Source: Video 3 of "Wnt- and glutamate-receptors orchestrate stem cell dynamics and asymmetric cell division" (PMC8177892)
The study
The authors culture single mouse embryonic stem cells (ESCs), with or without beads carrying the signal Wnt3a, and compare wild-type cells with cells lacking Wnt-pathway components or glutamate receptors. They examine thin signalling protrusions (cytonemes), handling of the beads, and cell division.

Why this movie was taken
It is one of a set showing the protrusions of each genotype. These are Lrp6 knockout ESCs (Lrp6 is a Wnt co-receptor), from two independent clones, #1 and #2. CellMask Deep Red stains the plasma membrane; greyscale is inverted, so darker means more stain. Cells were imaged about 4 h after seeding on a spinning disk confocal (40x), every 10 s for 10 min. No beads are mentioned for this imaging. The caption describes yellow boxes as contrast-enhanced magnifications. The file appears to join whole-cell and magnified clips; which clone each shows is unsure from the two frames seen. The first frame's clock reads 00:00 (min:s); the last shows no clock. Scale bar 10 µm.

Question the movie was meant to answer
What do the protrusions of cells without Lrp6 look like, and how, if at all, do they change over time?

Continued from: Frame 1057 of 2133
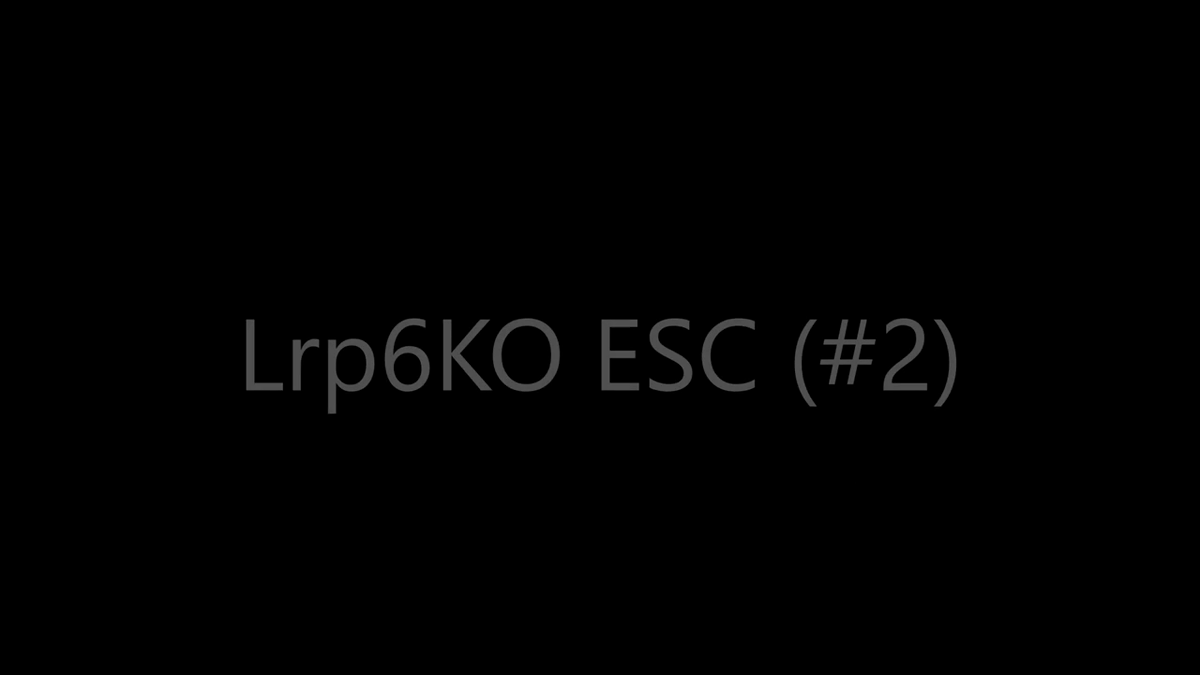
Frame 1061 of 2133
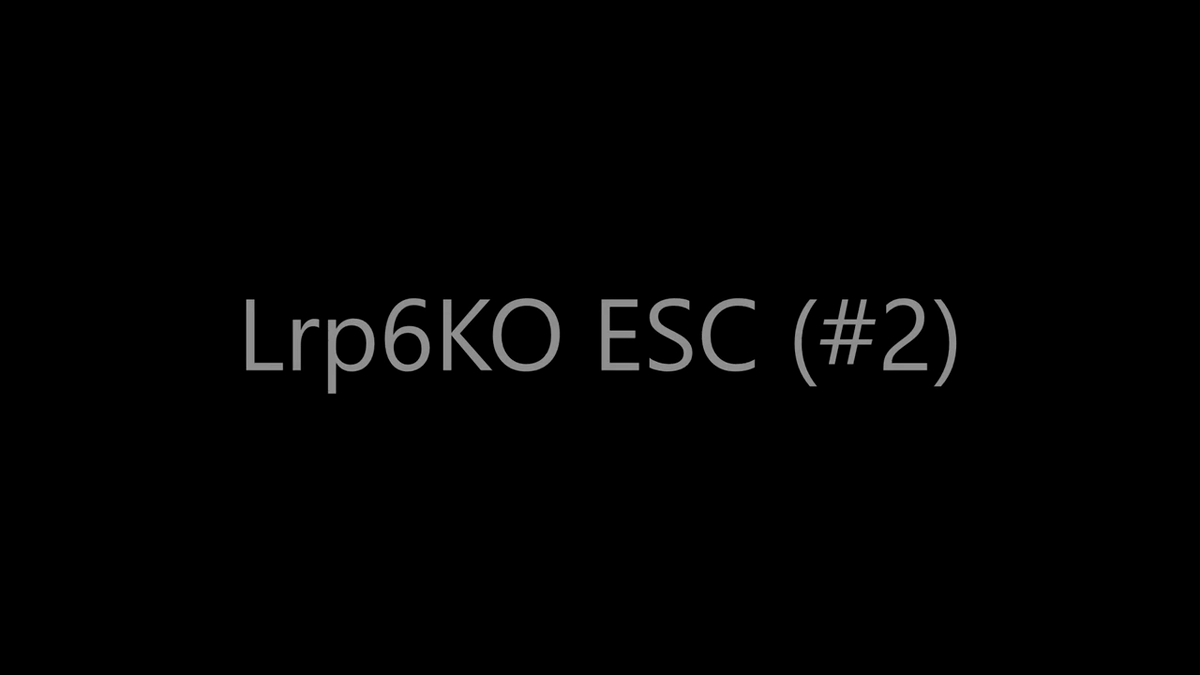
The Lrp6-knockout cells of clone #2 have not yet appeared; only their title is on screen, so no biological change or elapsed time can be read here. The conclusion therefore stays where it was: one clone #1 cell withdrew and restarted thin protrusions within minutes without Lrp6, and whether an independent clone does the same is still untested in this movie.

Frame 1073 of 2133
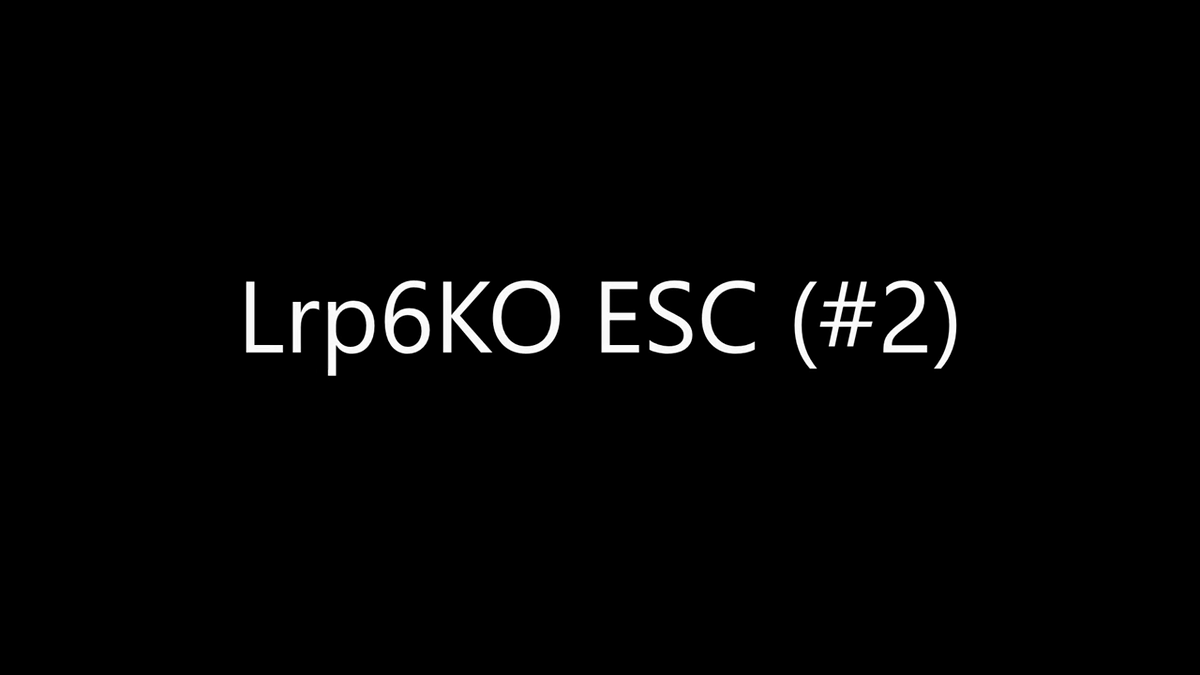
The Lrp6-knockout cells of clone #2 are still not in view; only their title is shown, so this interval carries no biological change and no elapsed cell time. The clone comparison therefore remains open. When a clone #2 cell appears, the useful test is whether it, too, withdraws individual protrusions and starts new ones within minutes, as the clone #1 cell did.

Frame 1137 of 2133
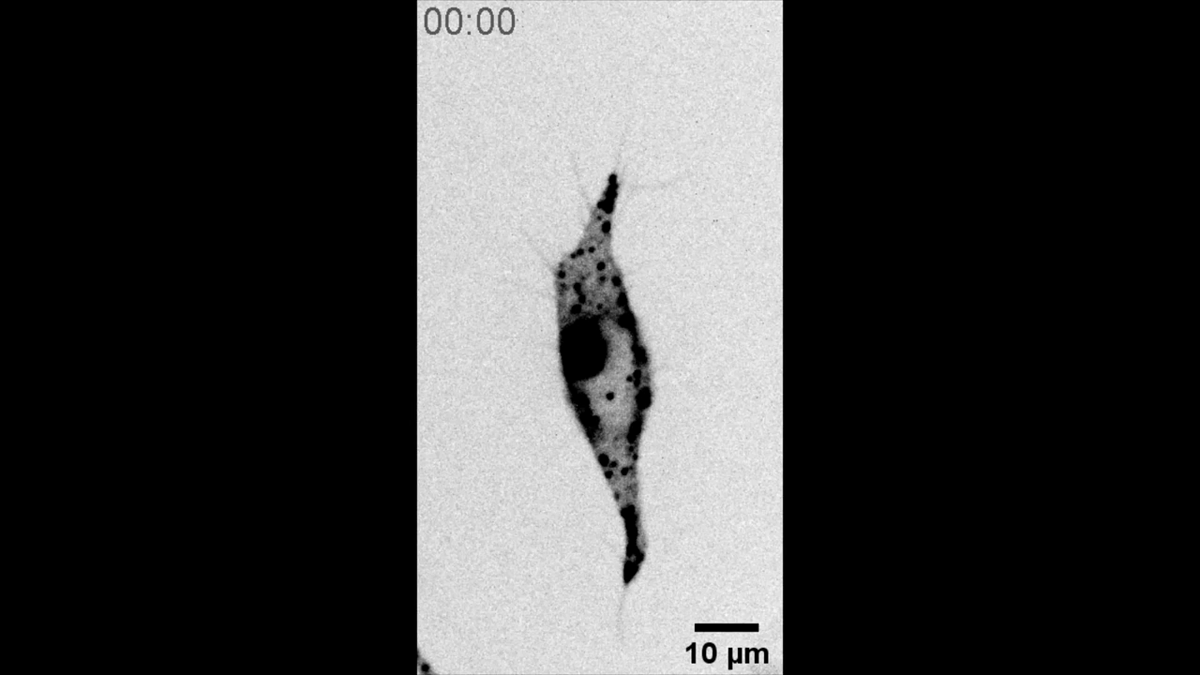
The clone #2 Lrp6-knockout cell has also built thin membrane protrusions, so their presence without Lrp6 is not peculiar to the first cell's line. It is spindle-shaped, about 65 µm long, and at time zero sends out several very faint filaments roughly 8–10 µm long. Three fan out around one narrow end, one or more leave the angular shoulder behind it, and another extends from the opposite tip. They look finer than the first cell's thick-based protrusions, fitting slender actin-supported filopodia, but retraction fibres left by a withdrawing edge could look similar.

Stained bodies, probably endosomes, fill the cytoplasm and pack into both tips. A much larger body, about 7 by 10 µm, presses against a paler region that is probably the nucleus. It could be a perinuclear cluster of endocytic compartments merged by saturated stain, or one swollen vacuole. With only the starting state shown, growth and withdrawal in this clone remain untested.

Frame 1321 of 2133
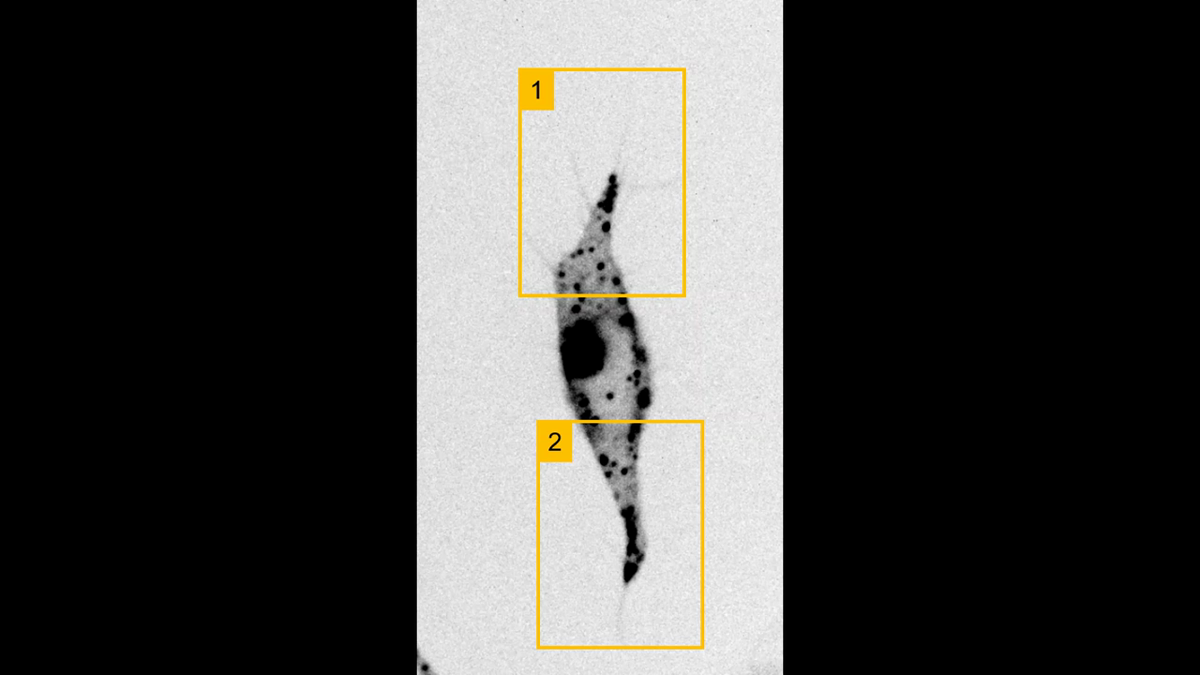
The clone #2 Lrp6-knockout cell also rebuilds its protrusions within minutes, so this behaviour is not peculiar to the first cell's line. One narrow end keeps probing: a faint fan spreads sideways by about 04:00, draws out into a filament at least 10 µm long by 05:30, and is nearly gone by 07:00. A second veil spreads beside and then around the tip by 08:00 and by 08:30 has become a thick fork about 8 µm long, with stained bodies inside or along its branches. By 10:00 its branches are slimmer and a faint outgrowth stands on the other side. Local actin assembly probably spreads the veils and drives the fork. The shoulder's filaments come and go throughout, returning clearly after 09:00.

The opposite tip bunches up with short filaments by 01:50, then tapers, ending about 5 µm further in. Adhesion release with actomyosin contraction could explain this; with the fork at the other end, it hints at polarization, but no clear migration.

The large perinuclear body becomes notched and lobed, which favours clustered endosomes over one swollen vacuole. A neighbour reaches in and changes shape. The cell now shown is back at time zero, with both ends marked for magnification.

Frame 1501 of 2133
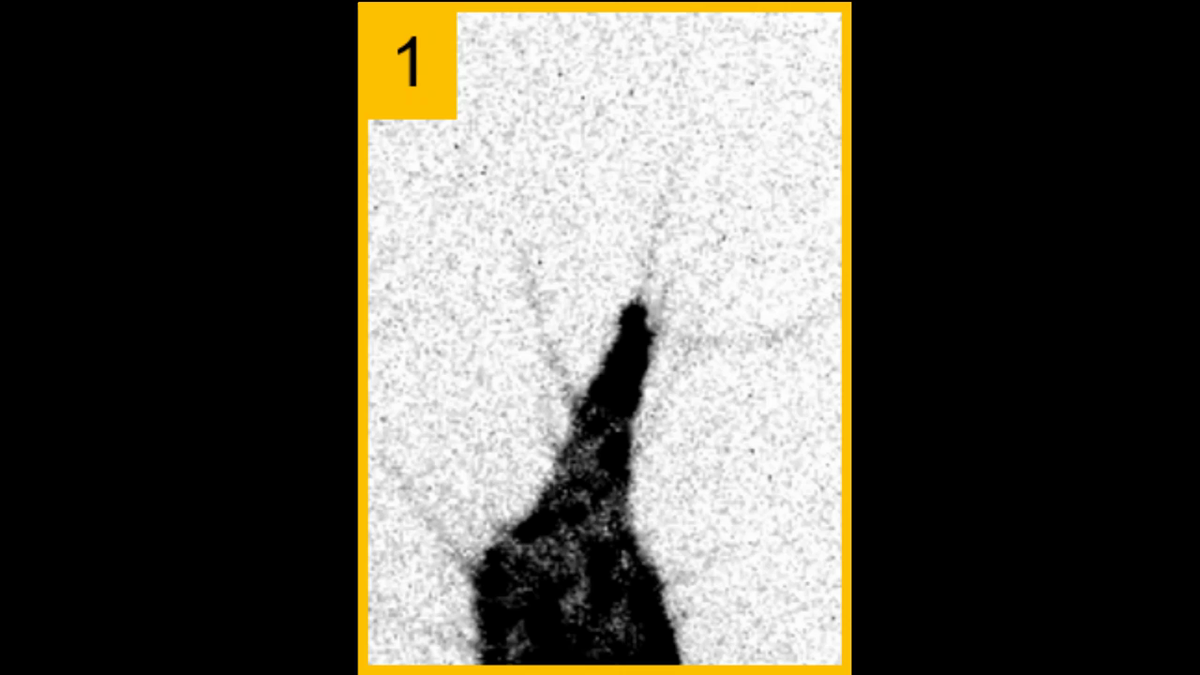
The clone #2 Lrp6-knockout cell has not changed: this magnified end matches its time-zero shape, so the view is a baseline for the sheet and fork that form here later. It shows that the filaments have separate roots. One continues forward from the tip, with a short strand beside its base; another leaves sideways just behind the tip. A third rises from the flank about 6 µm further back, and a fourth leaves the shoulder, which refines my description of a fan around the tip. Probably several small actin assemblies work independently here, rather than one shared base fraying outward.

The flank and sideways filaments bend gently, which fits flexible filopodia better than taut retraction fibres. The straighter shoulder filament continues from a sharp corner beside a concave edge, so it could be a fibre under tension at an adhesion. All are close to background noise, so their true ends may lie further out.

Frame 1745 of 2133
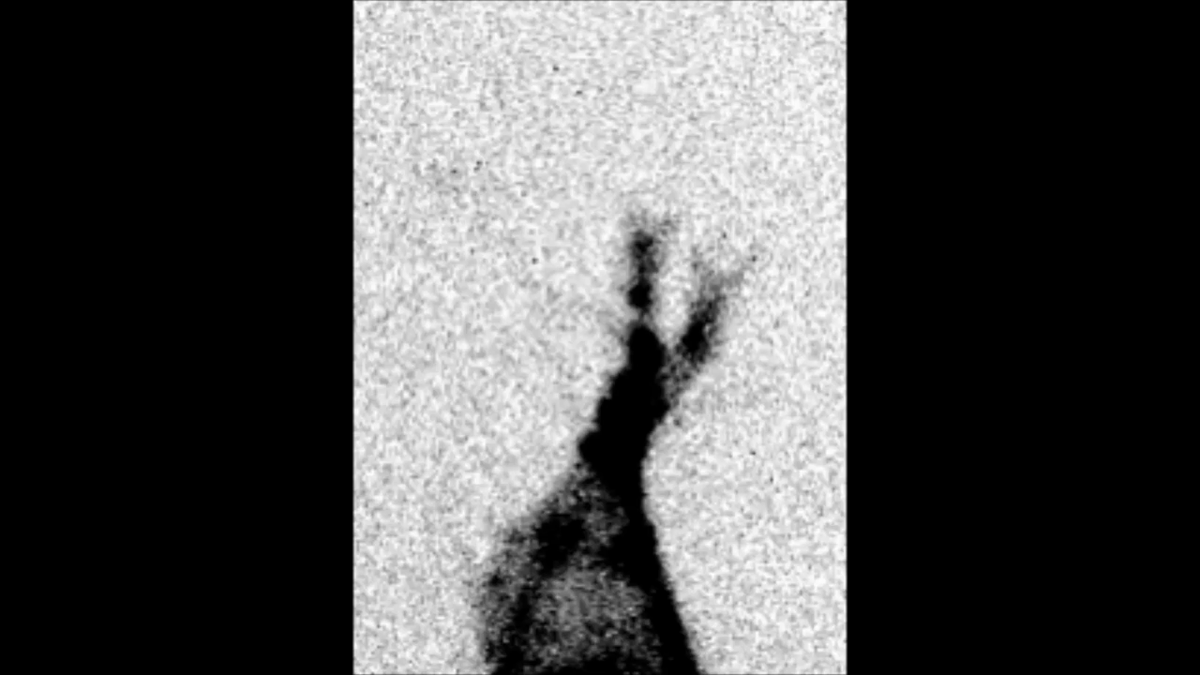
The clone #2 Lrp6-knockout cell replaces its fine filaments at this end with membrane-rich outgrowths made in two rounds. The sideways filament is lost early while the forward one persists before fading. At about 04:00 a fan-like sheet rises just behind the tip, narrows, and by 05:30 sends a filament at least 10 µm out, beyond the view; it then swings forward and fades. At about 07:20 a second sheet appears on the same flank, spreads round the tip by 07:40–08:00, and within half a minute gathers into two branches, one in line with the shaft and one at its side, both with frayed ends. The fork therefore forms as one veil condenses into two arms, probably as actin gathers into bundles where the sheet withdraws between them. Repeated outgrowth on this flank suggests that local actin assembly restarts there.

The shaft thickens, and dark bodies appear in both branches. These could be endosomes moving outward or folded surface membrane.

The shoulder's filaments come and go, several at a time early on and fewer later, while its corner rounds. That fits changing attachments there, although its blurring also allows defocus.

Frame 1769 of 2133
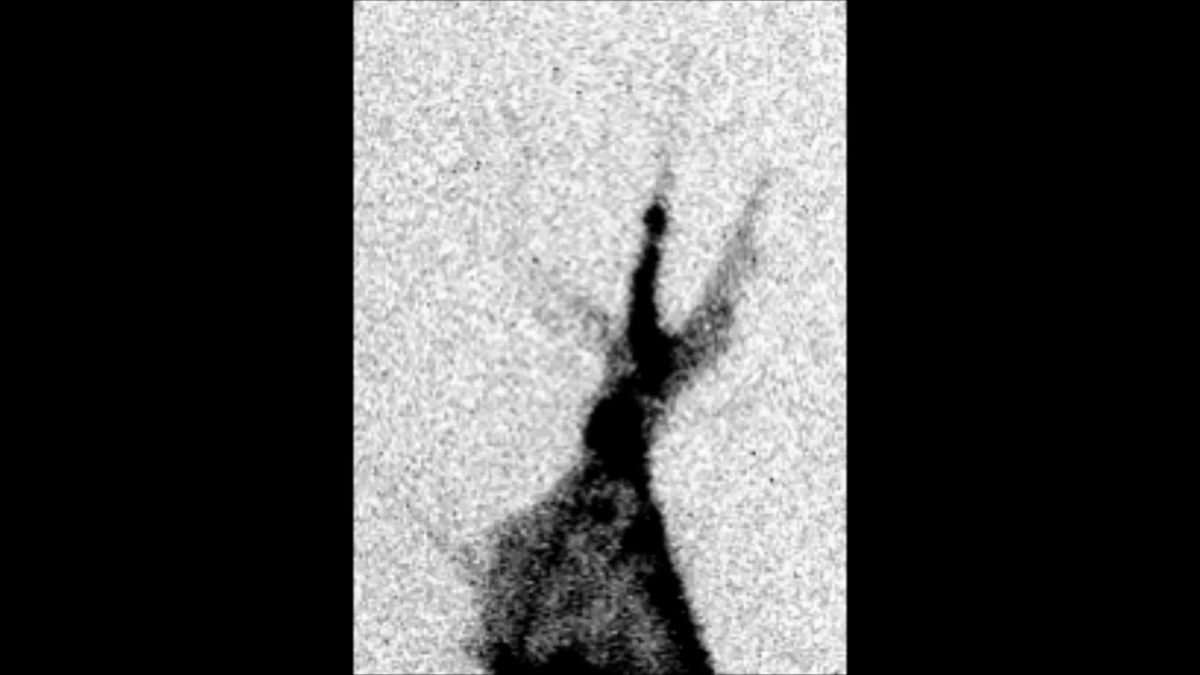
The clone #2 Lrp6-knockout cell turns its fork into a several-branched probing end within about 80 s. The tip branch pushes a faint filament far ahead, then shortens it, while its separate stained bodies join into a continuous shaft that ends in a small bulb. This fits a fast actin-driven filament followed by slower delivery of membrane or endosomes, though folded surface membrane is also possible. The side branch lengthens to a smooth taper and pales as its dark body fades, perhaps by spreading its membrane or by moving out of focus.

A new, faint fan-like outgrowth with a fine filament rises on the opposite flank of the shaft, so outgrowth is not confined to one side. Faint filaments also return at the shoulder, as they have several times before. Behind the fork, the stained mass in the shaft partly separates, leaving a rounded body at the neck, probably through redistribution of endosomes.

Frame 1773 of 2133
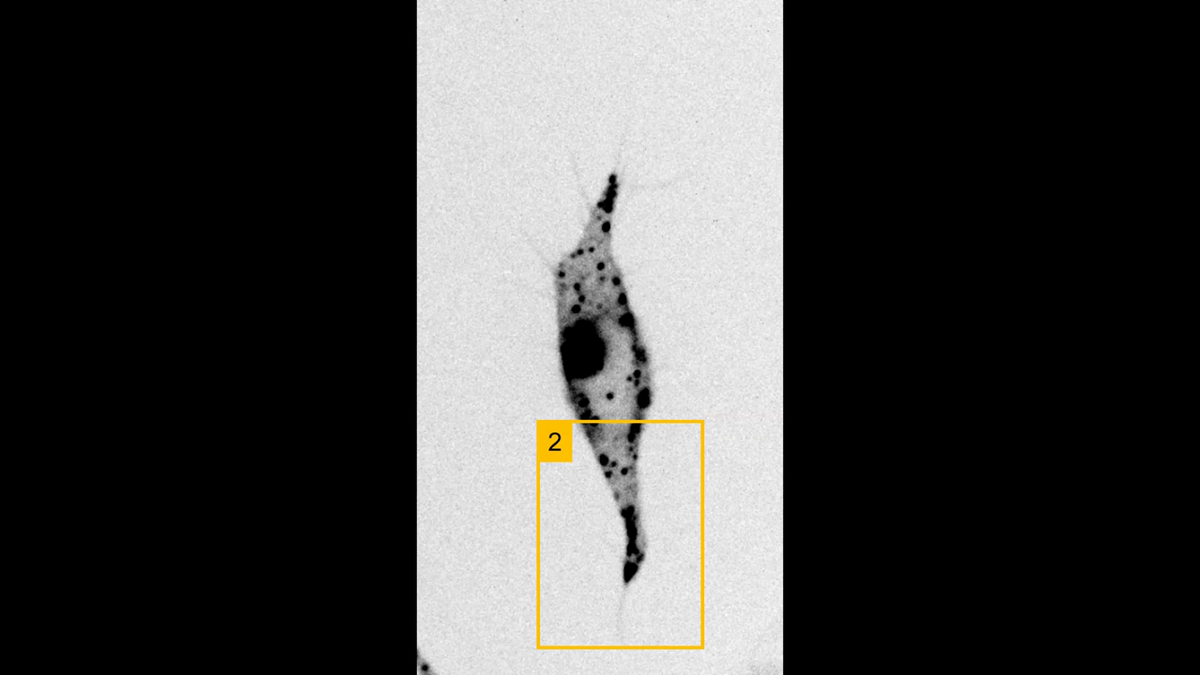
The clone #2 Lrp6-knockout cell has not withdrawn its fork: this is its time-zero state again, with the opposite end now marked for magnification. At the start this end looks less exploratory than the other, carrying one visible filament, very faint and about 9 µm long, that continues the line of the tapering tail. The other end and its shoulder carry several filaments pointing in different directions.

A lone filament in line with the tail could be a retraction fibre left on the substrate as the end draws in, or a slender actin-supported filopodium. If it is a fibre, it should stay straight and fixed while the tip moves along it; a filopodium would be more likely to sweep, or to lengthen and shorten.

Stained bodies, probably endosomes, fill the last 12 µm or so of the tail almost in single file, perhaps because the narrow cytoplasm confines them. The magnified sequence may show whether they move back as this end shortens.

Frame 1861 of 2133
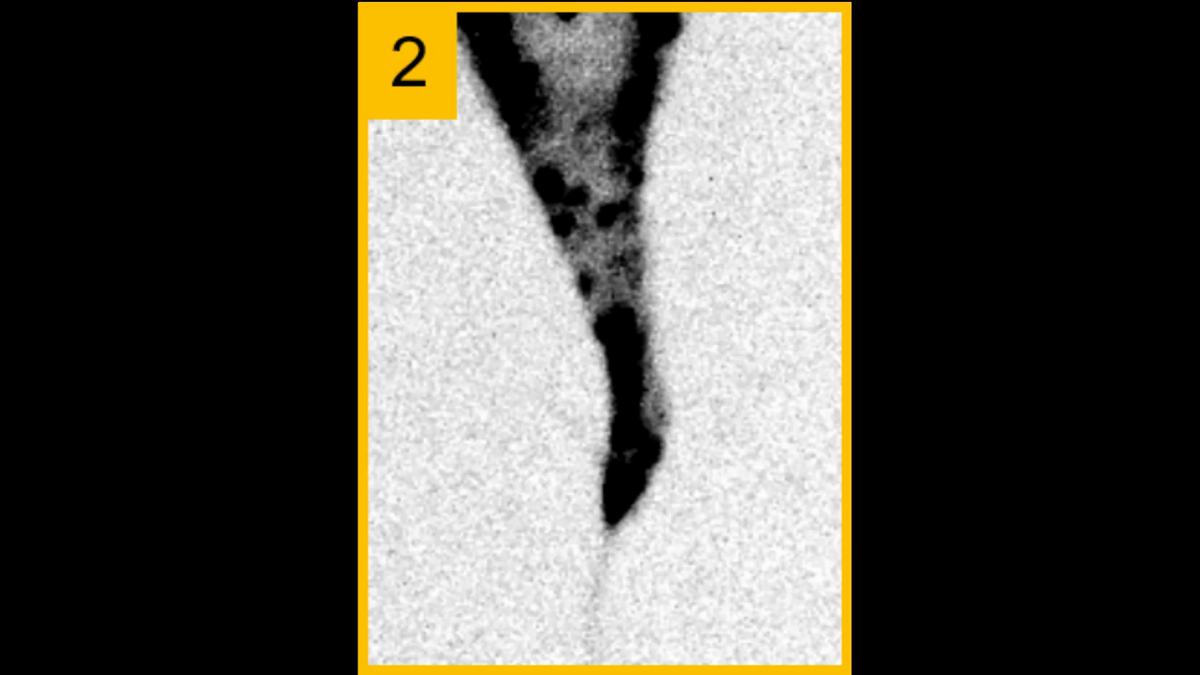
The clone #2 Lrp6-knockout cell has not changed: this magnified tail matches its time-zero shape, so it serves as the baseline for the later shortening of this end. No other filament stands out along the smooth flanks, which supports the view that this end starts with less outgrowth than the other.

The single filament leaves the very point of an obliquely shaped tip and bends slightly over roughly 7–8 µm before fading near the edge of the view. The slight bend argues weakly against a taut retraction fibre, but a fibre stuck down along a curved path could look the same, so its identity stays open.

Just behind the tip, one flank carries a small, paler lobe of cytoplasm or membrane. It could be a local ruffle or the start of a sheet, or just tail not filled by stained bodies. The solid core is those probable endosomes merged by enhanced contrast; a faint seam near the tip still separates them.

